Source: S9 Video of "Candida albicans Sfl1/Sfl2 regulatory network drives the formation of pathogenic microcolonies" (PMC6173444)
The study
The authors grow the fungus Candida albicans on surfaces under continuous liquid flow, and compare wild type with strains lacking candidate transcriptional regulators, to test which of these affect the surface growths called microcolonies.

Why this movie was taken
It is one of a set of films of regulator deletion strains. This one shows Δrca1, a homozygous knockout of RCA1, in a plastic flow chamber at 37°C in YPD medium, at a shear force of 0.8 dynes/cm². There is a single panel, in transmitted-light darkfield without fluorescent markers: material that scatters light looks bright and empty substrate looks dark. Until 2 h (attachment phase) the medium carries cells (1×10⁶ per ml), with an image every 2 min; from 2 h (growth phase) the medium is cell-free, with an image every 15 min. The playback speed in real time therefore changes at 2 h. The red clock gives hours, from 0.40 to 9.25 h. Flow runs from right to left. Scale bar (red) 100 µm.

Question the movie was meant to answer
How do Δrca1 cells attach to the surface and grow under flow over time?

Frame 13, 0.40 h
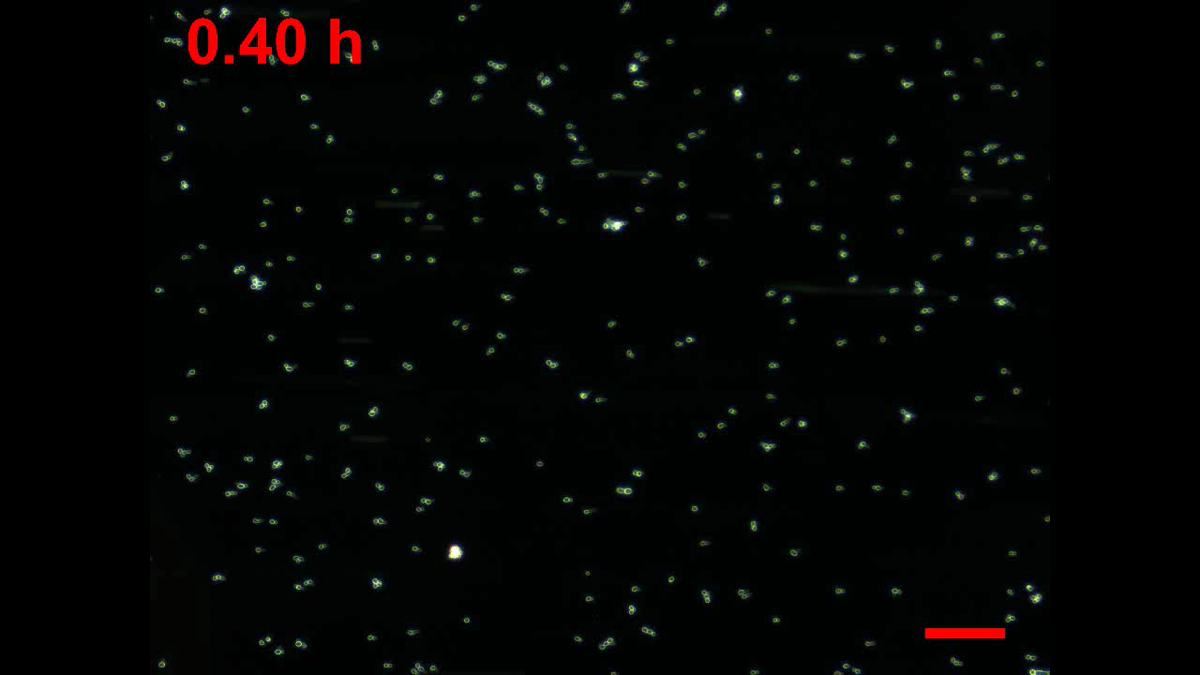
Candida albicans colonises a surface in steps: suspended yeast cells touch it, wall adhesins hold them against shear, and the anchored cells then multiply. At 37°C, yeast typically send out germ tubes that extend as hyphae and display hypha-associated adhesins such as Als3 and Hwp1. These filaments can strengthen anchorage and bind cells together into a microcolony. Rca1 is a bZIP transcription factor, best known from other work for CO2-responsive control of the carbonic anhydrase gene NCE103. In that work its deletion also slowed growth in YPD and strongly reduced germ tubes in serum (PMC3257301). Its loss here tests whether attachment, filamentous growth or retention under flow depends on it.

At 0.40 h the mutant is in the attachment phase, and it is already sticking: attached cells and small groups have accumulated steadily from about 25 to 255 per mm² since the clock started. Faint streaks along the flow axis are probably unattached cells carried past during the exposure. Most attached cells are round to oval yeasts outlined by their scattering edges, single or paired as mother and bud, with some small clumps that may have arrived intact. Several carry a short, dim projection, possibly an early germ tube, though a bud is hard to exclude at this size. Rca1 is therefore not required for initial adhesion, and attachment is not visibly weak: the study's wild-type film reaches about 145 objects per mm² and a similar covered area by this time, although the number of cells delivered may differ.

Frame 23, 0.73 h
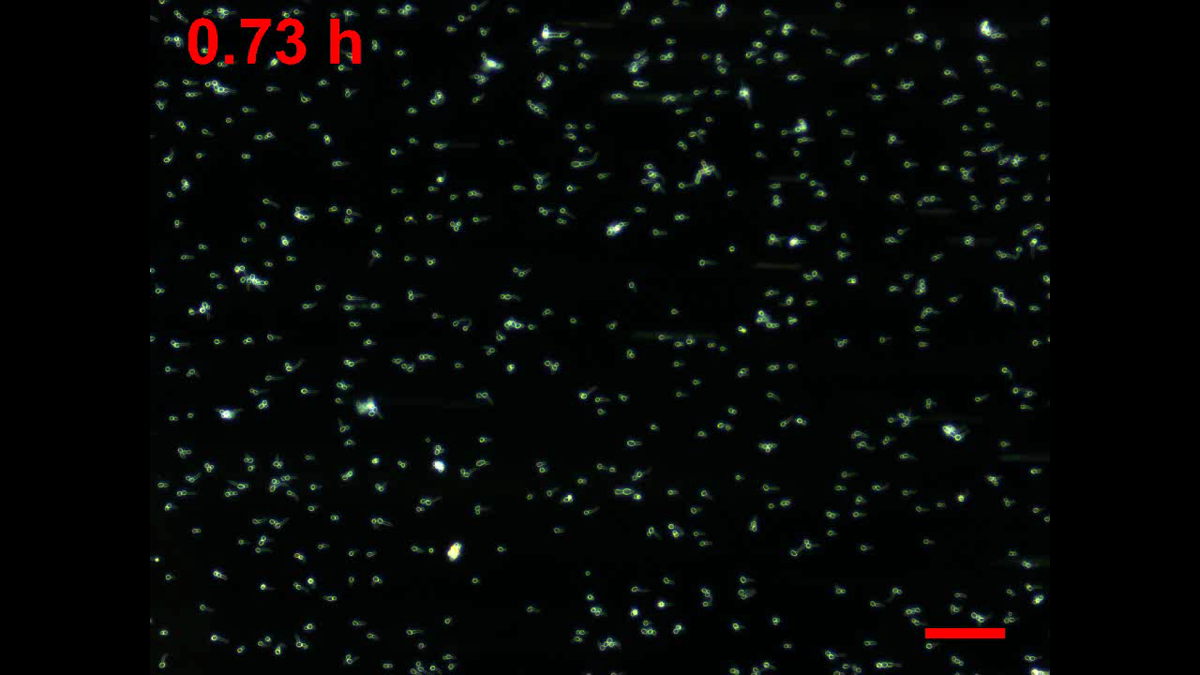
The Δrca1 population is colonising the plastic mainly by recruitment, and its attached cells are now filamenting. Attached cells have roughly doubled in 20 min, too fast for yeast division, and newcomers appear singly on bare plastic while most earlier cells hold their positions. Arrivals continue through the interval without an obvious burst. Some bright clumps appear whole between neighbouring time points, so they were captured as aggregates, probably held together by adhesin-bearing germ tubes in suspension.

Individual resident cells have lengthened their dim projections into narrow tubes, supporting the earlier germ-tube reading: polarised, actin-guided tip growth starts without Rca1. Many tubes point upstream, their round mother cells lying downstream. Probably the germ tube is the stronger anchor, perhaps through hypha-associated adhesins, and shear swings the mother cell behind it. Rca1 is thus dispensable for early filamentation and retention so far; normal rates would need a wild-type comparison.

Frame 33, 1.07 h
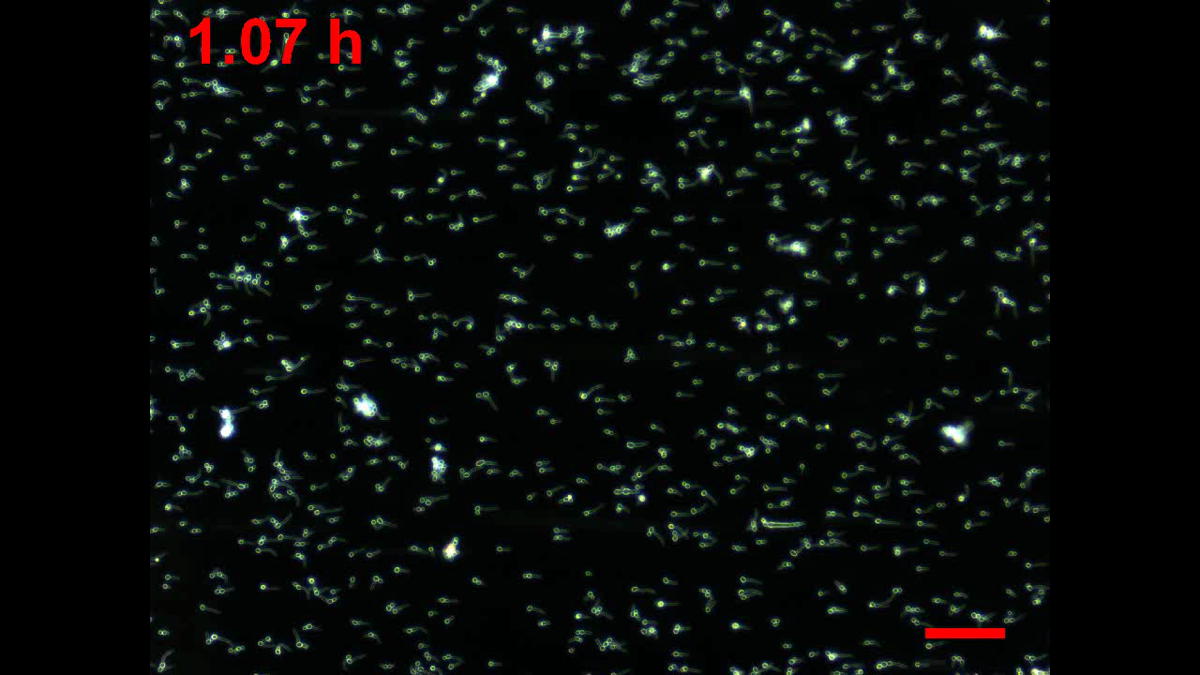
The Δrca1 population is still colonising mainly by capture, while its resident cells elongate into young hyphae. Single cells keep filling bare plastic without an obvious burst, and most earlier cells hold their positions, so attachment still far outpaces loss. Residents have extended their tubes by several micrometres in 20 min, consistent with sustained tip growth, in which secretory vesicles are known to deliver membrane and wall enzymes to the apex.

Some newcomers already carry tubes. One filament bundle about 50 µm long appears between 0.90 and 0.97 h and stays, far too fast for growth in place, so cells are probably also filamenting in the inflowing medium. Several clumps enlarge in steps within minutes, which points to aggregates or cells sticking to those already anchored, presumably through hyphal adhesins.

The bias toward upstream-pointing tubes persists as they lengthen. This fits tube anchorage with a trailing mother cell, though growth oriented by flow is not excluded.

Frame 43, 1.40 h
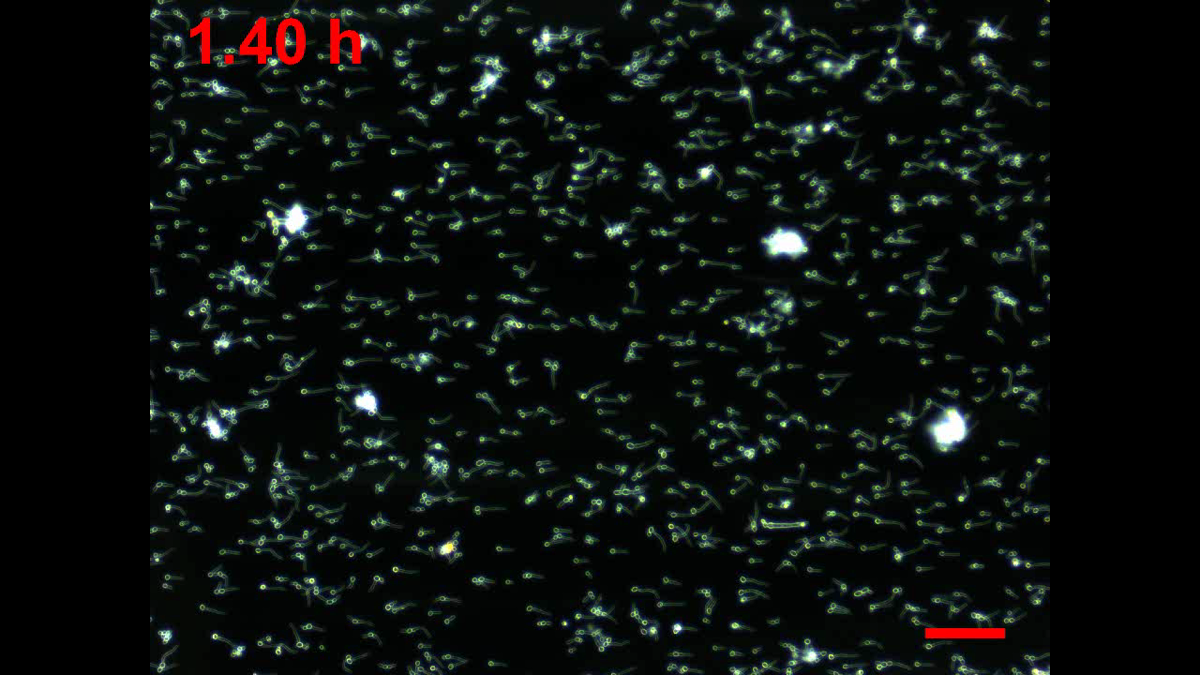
The Δrca1 population is shifting from filling bare plastic toward lengthening its hyphae and adding to existing clumps. Single-cell numbers rise only modestly, while most residents hold position and extend by several more micrometres, many tubes now reaching 20-30 µm. Polarised growth is therefore sustained without Rca1, and the upstream bias persists.

The largest gains come in steps: one clump brightens and spreads between 1.13 and 1.17 h, another between 1.17 and 1.23 h, and a third thickens repeatedly. Cell division is too slow for such jumps, so anchored clumps are probably catching filamentous cells or aggregates from the flow, with protruding hyphae and cell-cell adhesins acting as a net. These are captured aggregates so far, not microcolonies built by growth from single founders.

Retention is not uniform. One bright downstream clump loosens from about 1.20 h; between 1.30 and 1.33 h most of it draws together again some 15 µm further downstream, leaving a few cells at its former site. Another thins by 1.40 h. Shear has probably peeled the first from part of its footing and stripped or flattened weakly held cells in the second; neighbouring single cells stay put.

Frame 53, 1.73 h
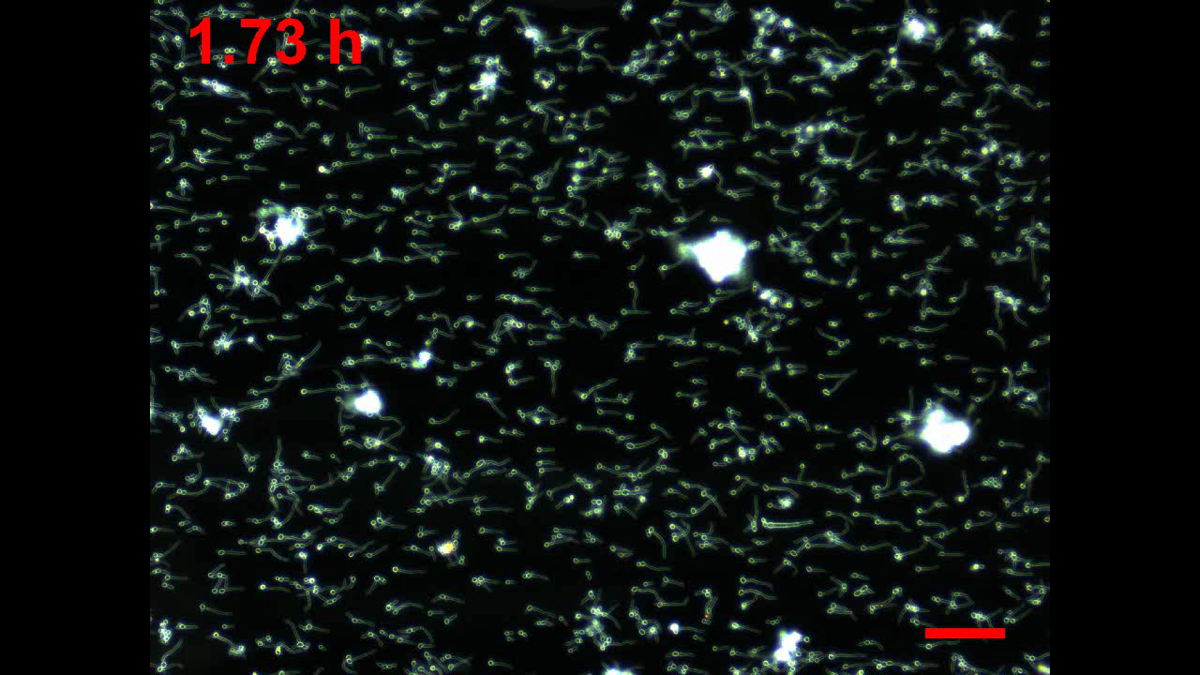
The Δrca1 population now gains most of its visible mass in a few clumps, and its weak point is how firmly those clumps are anchored. The central clump nearly triples its footprint in 20 min, far too fast for division, so it is probably still catching filamentous cells from the flow, though shape change and saturated scattering may add to its apparent size. It first grows a downstream lobe while its base holds, then between 1.60 and 1.70 h slips about 80 µm downstream, more than half of that within 2 min, leaving small groups of tubed cells at its former site. Drag rises as a clump projects into the flow, so its upstream attachments have probably stretched and then given way, while cell-cell adhesion kept most of it together, letting it roll or slide and perhaps gather cells on the way. A clump near the lower edge shifts downstream by about 20 µm too, whereas the large upstream one nearly doubles its footprint with little net movement.

Most single residents hold position and lengthen further, many tubes now reaching 30-40 µm. Rca1 loss has not stopped tip growth or cohesion. Clumps are also lost from the surface in the study's wild-type film, so weak clump anchorage is probably not peculiar to the mutant.

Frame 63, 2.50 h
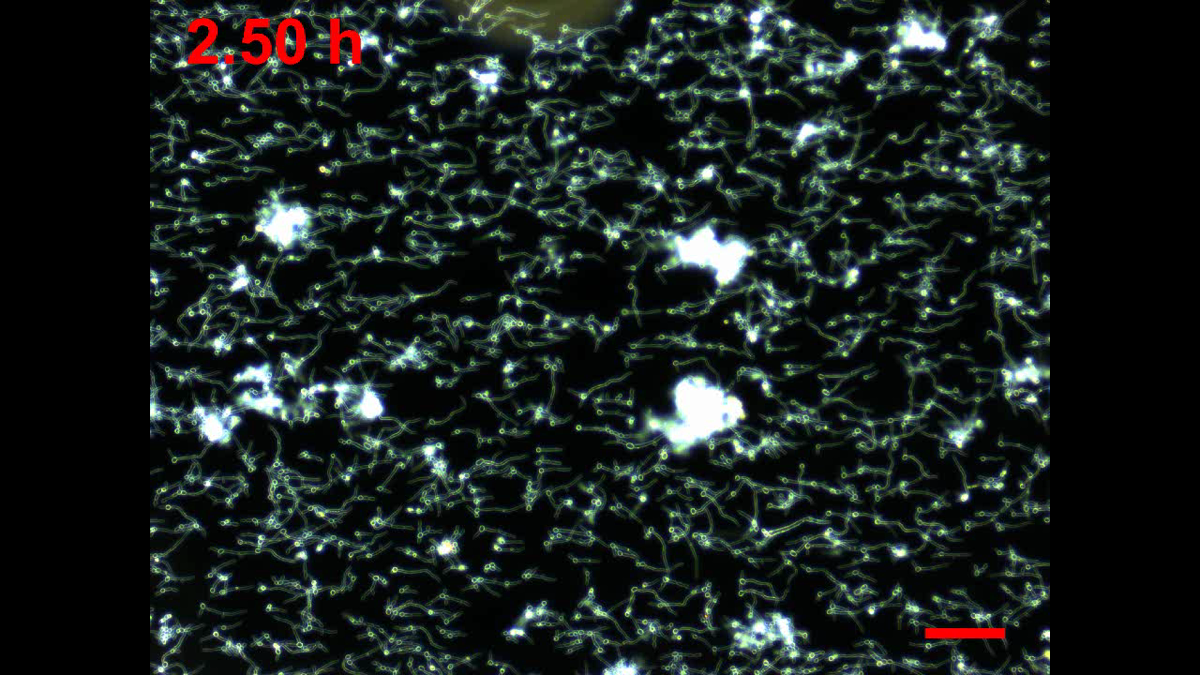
The Δrca1 population has passed from capture to growth. Cell-free medium replaced the suspension at 2 h, yet cover is much denser by 2.50 h because resident hyphae kept extending, many to about 50-80 µm. Tip growth therefore continues without Rca1, and neighbouring filaments, still mostly aligned with the flow, now cross into a loose mesh.

The clumps remain the unstable element. The large upstream one, previously stationary, leaves its site between 1.90 and 1.97 h, and a similar mass lodges about 300 µm downstream, leaving a small remnant behind. It is probably the same aggregate, detached whole and caught again, though a different arrival is possible. The central clump collapses into a smaller, elongated shape between 1.83 and 1.90 h, and another is drawn out into a downstream string by 2.00 h, then persists as patches. Drag apparently exceeds basal anchorage before it breaks cell-cell cohesion. Single hyphae beside these sites mostly stay put, and the major clumps move little between 2.00 and 2.50 h, perhaps because lengthening hyphae re-anchor them.

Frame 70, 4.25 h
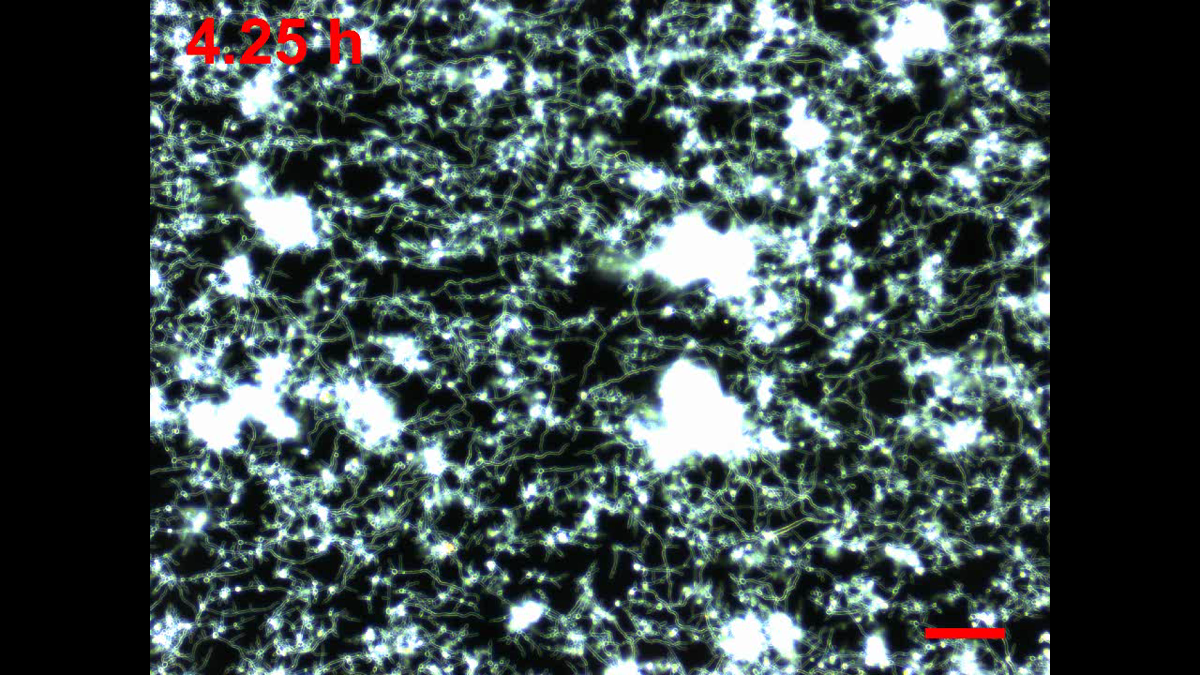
The Δrca1 population is now building biomass mainly by growing in place. With no cells in the supply, its clumps enlarge gradually rather than in jumps. The two central ones roughly triple their footprints while holding position, which supports the earlier idea that growing hyphae re-anchor them; part of the gain comes from absorbing adjacent filaments and from saturated scattering. Downstream, the strung-out clump remnants thicken and fuse into a continuous mass, so captured fragments can seed microcolonies.

The surface layer also changes character. Filaments cross and thicken, and from about 2.75-3.25 h mother cells and older hyphae put out many short side branches and small rounded cells, which multiply into bright clusters by 4.25 h. These are probably secondary hyphae, buds and lateral yeast, which C. albicans is known to form along hyphae, though cells shed upstream and recaptured could contribute. Growth is thus shifting from lengthening of first germ tubes to branching and budding, which multiplies the number of growing sites.

By 4.00-4.25 h the upper central clump trails a blurred downstream tail, probably loose cells or filaments raised into the flow. Saturated scattering hides clump thickness and may exaggerate the final brightness jump.

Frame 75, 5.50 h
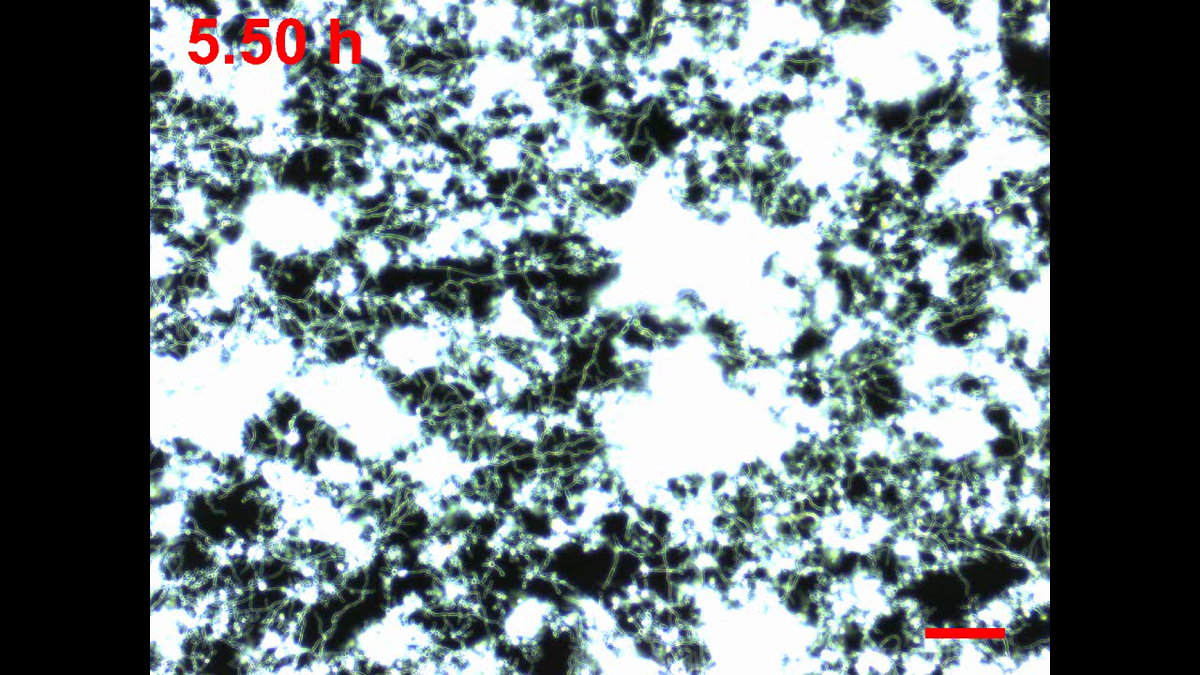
The Δrca1 population is thickening into fused microcolonies, still mainly by growth in place, but cohesion is failing locally. Most major clumps keep their positions; the lower central one at least doubles its footprint in 75 min, partly by absorbing neighbouring patches, and saturated scattering inflates this. The upper one expands further, also by merging with patches upstream, and the downstream remnants become a broad mass. Between them, bud-like clusters swell and coalesce while hyphae in the gaps persist, consistent with branching and lateral budding adding much of the biomass.

Thickening also raises drag. Several patches that carried filaments become nearly bare: one below the downstream mass by 5.00 h, others near the upstream edge by 5.50 h. Groups of linked cells have probably peeled off together. The upper central clump keeps its loose downstream tail until 5.25 h, then shows a compact lobe there by 5.50 h, so that material was probably pressed down or reshaped, though partial loss is possible. Rca1 is therefore not required for microcolony growth, and retention is if anything strong: most of this field is covered at 5.50 h, whereas the study's wild-type film has lost much of its early cover by then and keeps only about 5%.

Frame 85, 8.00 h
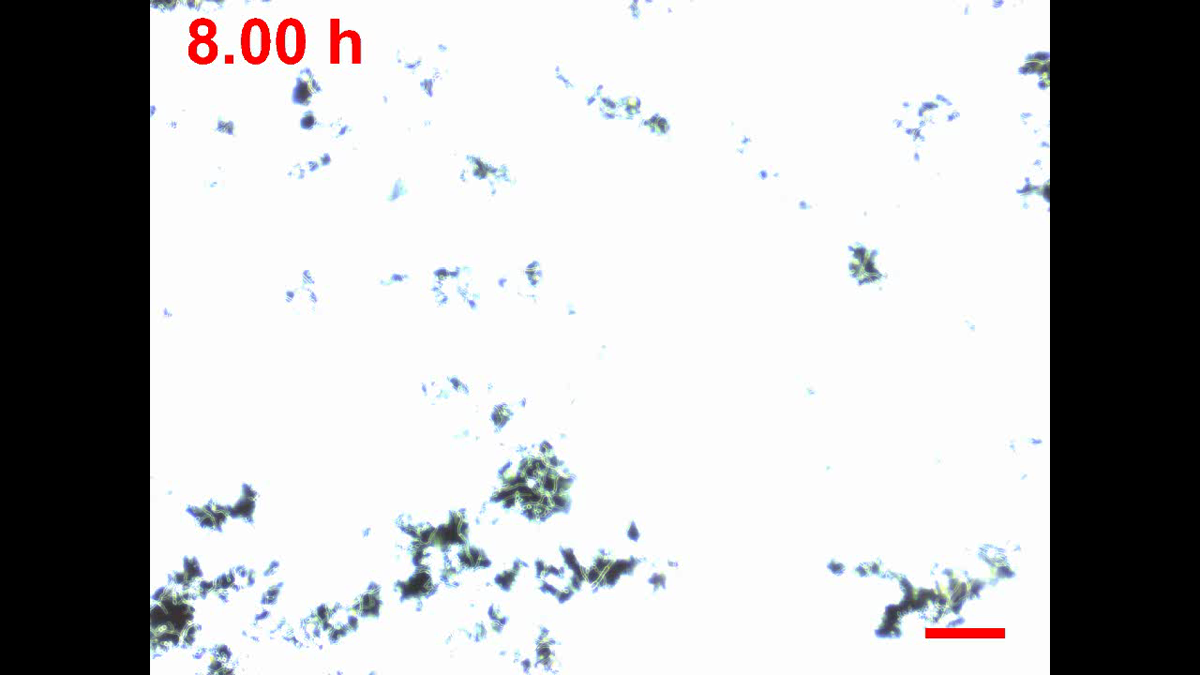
The Δrca1 population is fusing into a nearly confluent biofilm, with growth now outpacing visible loss. The two central microcolonies broaden until the strip of filaments between them narrows at 6.25 h and disappears by 6.75 h. Smaller clusters coalesce across the field at the same time, closing most gaps by 7.50 h. Supply medium still brings no cells, so division and filament growth are probably the main source, helped by recapture of shed cells.

The remaining gaps lie largely where filaments were sparse or had peeled away, and sharp basal hyphae remain visible in them. Cells advancing from the margins, perhaps partly as an overhanging canopy, probably cover these hyphae. Local loss continues: below the centre, an overlying cluster clears between 6.50 and 7.00 h, exposing a hyphal mesh. That mesh keeps nearly the same outline to 8.00 h, but short branches and small cells multiply on its hyphae, so a stripped site still holds a living, anchored base that regrows.

Rca1 is thus dispensable for extensive surface growth, and the earlier peeling did not become general detachment. Saturated scattering now hides thickness and losses from upper layers.

